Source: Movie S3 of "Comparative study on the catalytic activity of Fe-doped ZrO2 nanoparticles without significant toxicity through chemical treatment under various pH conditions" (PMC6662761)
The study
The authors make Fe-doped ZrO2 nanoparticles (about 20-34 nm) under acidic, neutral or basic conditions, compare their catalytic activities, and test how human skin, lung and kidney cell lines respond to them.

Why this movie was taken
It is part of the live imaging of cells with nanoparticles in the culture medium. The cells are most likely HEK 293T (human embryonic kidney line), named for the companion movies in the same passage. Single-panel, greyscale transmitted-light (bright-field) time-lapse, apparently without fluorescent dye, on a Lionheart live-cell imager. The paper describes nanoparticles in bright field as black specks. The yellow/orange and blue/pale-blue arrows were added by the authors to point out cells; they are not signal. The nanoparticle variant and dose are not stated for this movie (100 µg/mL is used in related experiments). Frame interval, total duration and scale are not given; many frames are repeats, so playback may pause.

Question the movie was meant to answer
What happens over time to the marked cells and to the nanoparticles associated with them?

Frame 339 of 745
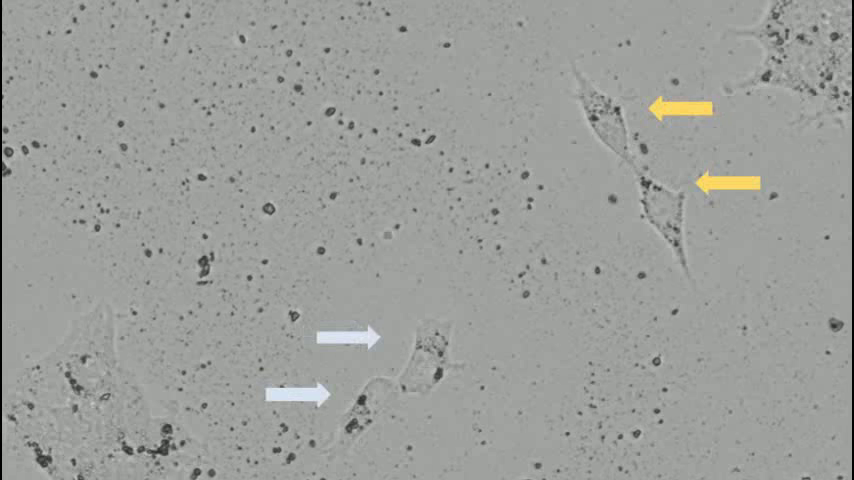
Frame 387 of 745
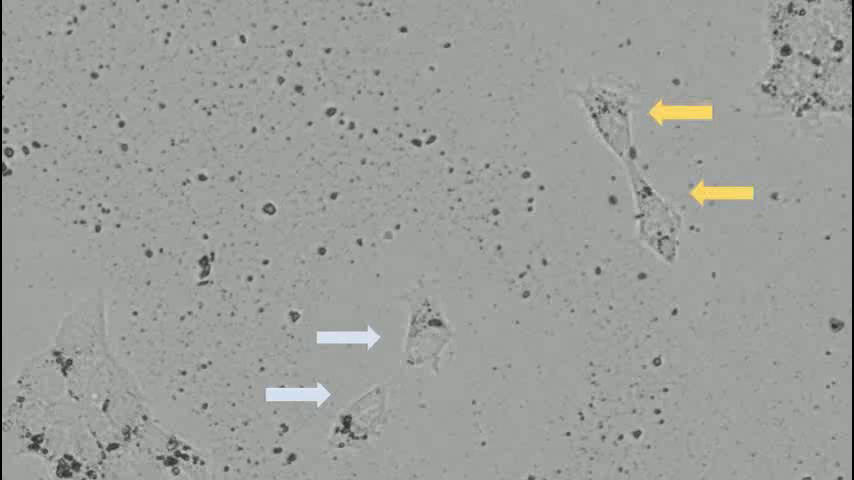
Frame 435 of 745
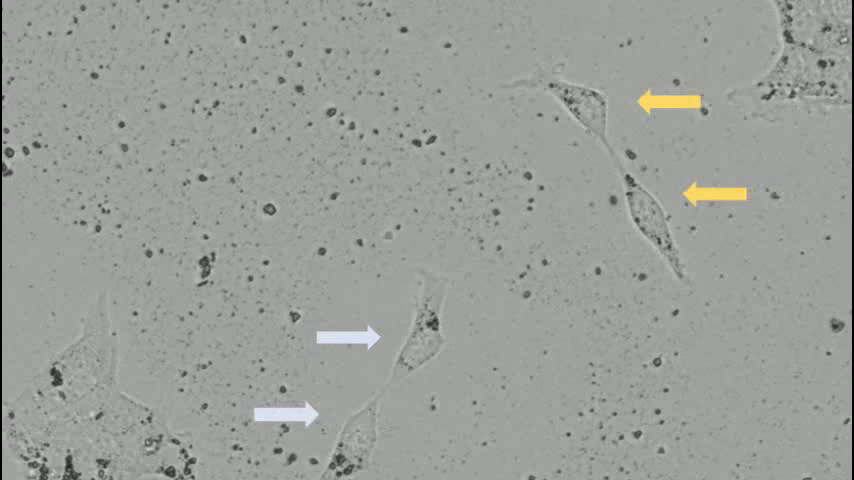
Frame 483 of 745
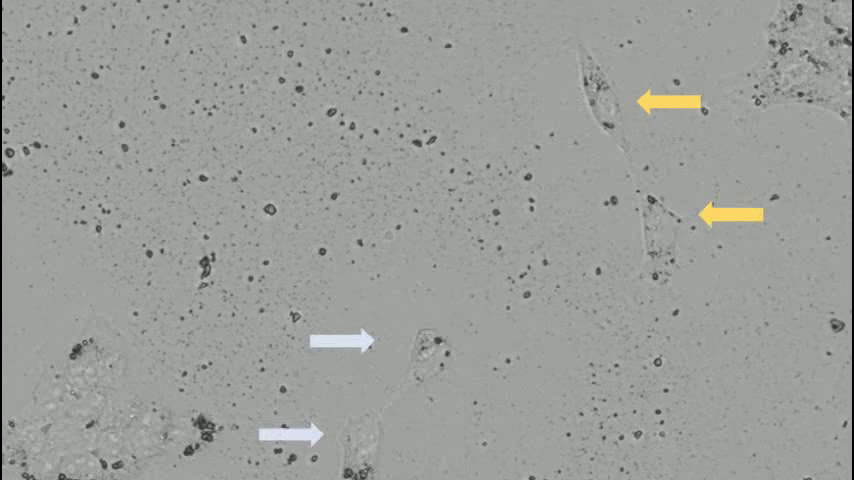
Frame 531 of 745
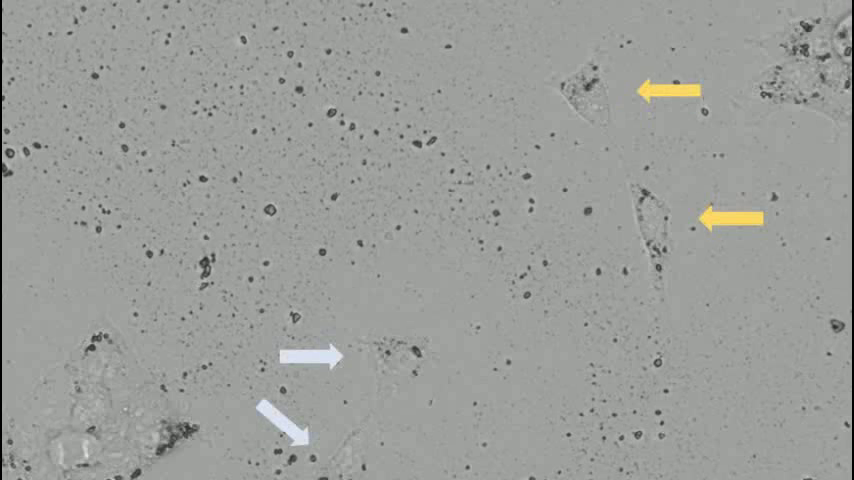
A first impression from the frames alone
The thin link between sisters may tether them: upper sisters take larger steps once it is lost, while the linked lower sister stays slow. Seen, as rough by-eye centroid estimates in contact-sheet pixels (a rounded marked cell is about 30 px). From 339 to 531, with the thread or neck visible, each upper sister shifts only about 5-16 px per time point, and their separation stays near 65-95 px despite repeated repolarisation. In the first step without the thread (531 to 579) they move about 30 and 50 px and separation jumps to about 150 px. Later steps are mostly about 10-30 px. The upper of the lower sisters, linked at most time points, stays at about 4-16 px per step over the same period, so a general change in medium or focus is an unlikely cause. Inference: a persistent bridge or adhesion holds daughters in a tug-of-war and its loss frees them. Faster crawling could instead have broken the link. This goes beyond the notes, which describe the links but not a change in motility.

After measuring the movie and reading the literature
Sister cells jump apart once their thread goes
In one pair of newly divided cells, both sisters moved farther per snapshot, on average, from the moment the thread joining them disappeared, but with one such event in 16 snapshots nobody can tell whether losing the thread freed them, their crawling broke it, or the timing was chance.

The test needed to show tethering, cutting the thread or filming its loss at short intervals with a bridge marker, cannot be run on this movie. What remains is one event: link loss in 1 of 2 sister pairs here and in none of three companion movies.

Two cells divide at about the same snapshot. Their sisters are joined first by a neck and then by a thread. The movie is really 16 snapshots with cross-fades, and drift is too small to explain the motion.

The basic change is there. While joined, the upper sister moves 5-28 px and the lower 9-45 px per snapshot. In the interval when the thread disappears they move 54 and 77 px, in opposite directions, and then average 32 and 38 px. A scan places the best change point there, p about 0.03 and optimistic. The authors' own arrows, used as a second track, agree for the pair (p = 0.015, or 0.042 without the loss interval) but weakly for the lower sister (0.088 and 0.242).

Several measurements go against tethering. Separation almost tripled, 54 to 151 px, while the cells were joined. Soon after division, still linked, they moved nearly as far per step as after the loss (36, 23, 18 against 42, 34, 28 px; p = 0.15). Eight of fourteen linked steps overlap later ones. With 7 px tracing noise the p value without the loss interval can reach 0.175. After the jump, the upper sister's next move was mostly back toward its partner.

The other pair gives one trackable cell. It did not speed up (16.1 then 10.5 px), which argues against a global change, but it made a 33 px step while apparently linked, its link is uncertain at 637, and it lies near a colony. The contrast with it gives p = 0.027, or 0.075 without the loss interval.

Order is unresolved: crawling could have broken the thread, or its scission could have allowed the jump. The thread's identity is also untested.

The source paper uses S3 for dilution of particles at division; Figures 1-4 and 9 show no sister links or movement. Sisters pulling on their bridge, and migration rupturing it, are known (PMC9730121; PMC5823655). Only the before-and-after step comparison, in one pair, would be new. I conclude that displacement rose around link loss in this pair, that ordinary late cytokinesis fits, and that tethering is not shown.

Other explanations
These overlap and do not sum to 1.
1. The thread restrained the cells and its loss freed them (first reader; about 0.12). For: small pair-mean steps of 8-19 px in the last four linked intervals, larger afterwards; comparison cell did not speed up. Against: early linked mobility, stretching while joined, reversal, n = 1.
2. A burst of crawling broke the thread (about 0.25). For: the largest steps fall in the loss interval; traction rupture is known (PMC5823655). Against: average steps stay larger afterwards. Order is unresolved because loss and jump lie between the same two snapshots.
3. Motility changed with time after division, independent of the link (about 0.2). For: early high, middle low, late high. Against: the other pair, dividing at about the same snapshot, shows no rise, but only one cell is trackable and it lies near a colony.
4. Chance variation in crawling (about 0.3). For: 8 of 14 linked steps overlap later ones; arrow track of the lower sister gives p = 0.242 without the loss interval; p reaches 0.175 under tracing noise. Against: both sisters rise on average and the scan gives p about 0.03.
5. Drift, focus or a skipped interval (about 0.1). Drift is excluded. A skipped interval is not, but the comparison cell's ordinary 18 px step argues against it, and a skip could not explain the later steps.

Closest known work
Nearest opened: PMC5823655 (passages). BJ fibroblast sisters with halted abscission try to migrate individually and traction ruptures the bridge. Same: sisters pull on a link until it breaks. Different: re-plated suspension-treated cells, and cause runs from migration to rupture.
PMC9730121 (review, passages): sisters pull on the bridge while migrating apart; tension correlates with separation speed; high tension delays abscission and a tension drop precedes it. Same setting; different question, scission rather than later crawling.
PMC5702049 (not opened, abstract opening only): separation of sisters in intestinal organoids; different tissue and structure.
Left as new: only a before-and-after comparison of step size around loss of the link, in one pair. I did not find that comparison in the passages read or in a limited search.

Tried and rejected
Could not be run: link cutting, bridge marker, shorter interval, more pairs, blinded second tracer. Automatic segmentation failed because cells merged with particles and the colony. Authors' arrows were used as a second track and only partly agree. Drift as cause was rejected. Loss before 579 was checked and not seen. S4 was rejected as a replicate. Eight literature searches returned mostly abscission machinery. Corrections to my first draft: eight searches, not nine; the comparison cell's 33 px step exceeds three of six later steps, not two; the claim that S2 shows variation 'of this size' is withdrawn.

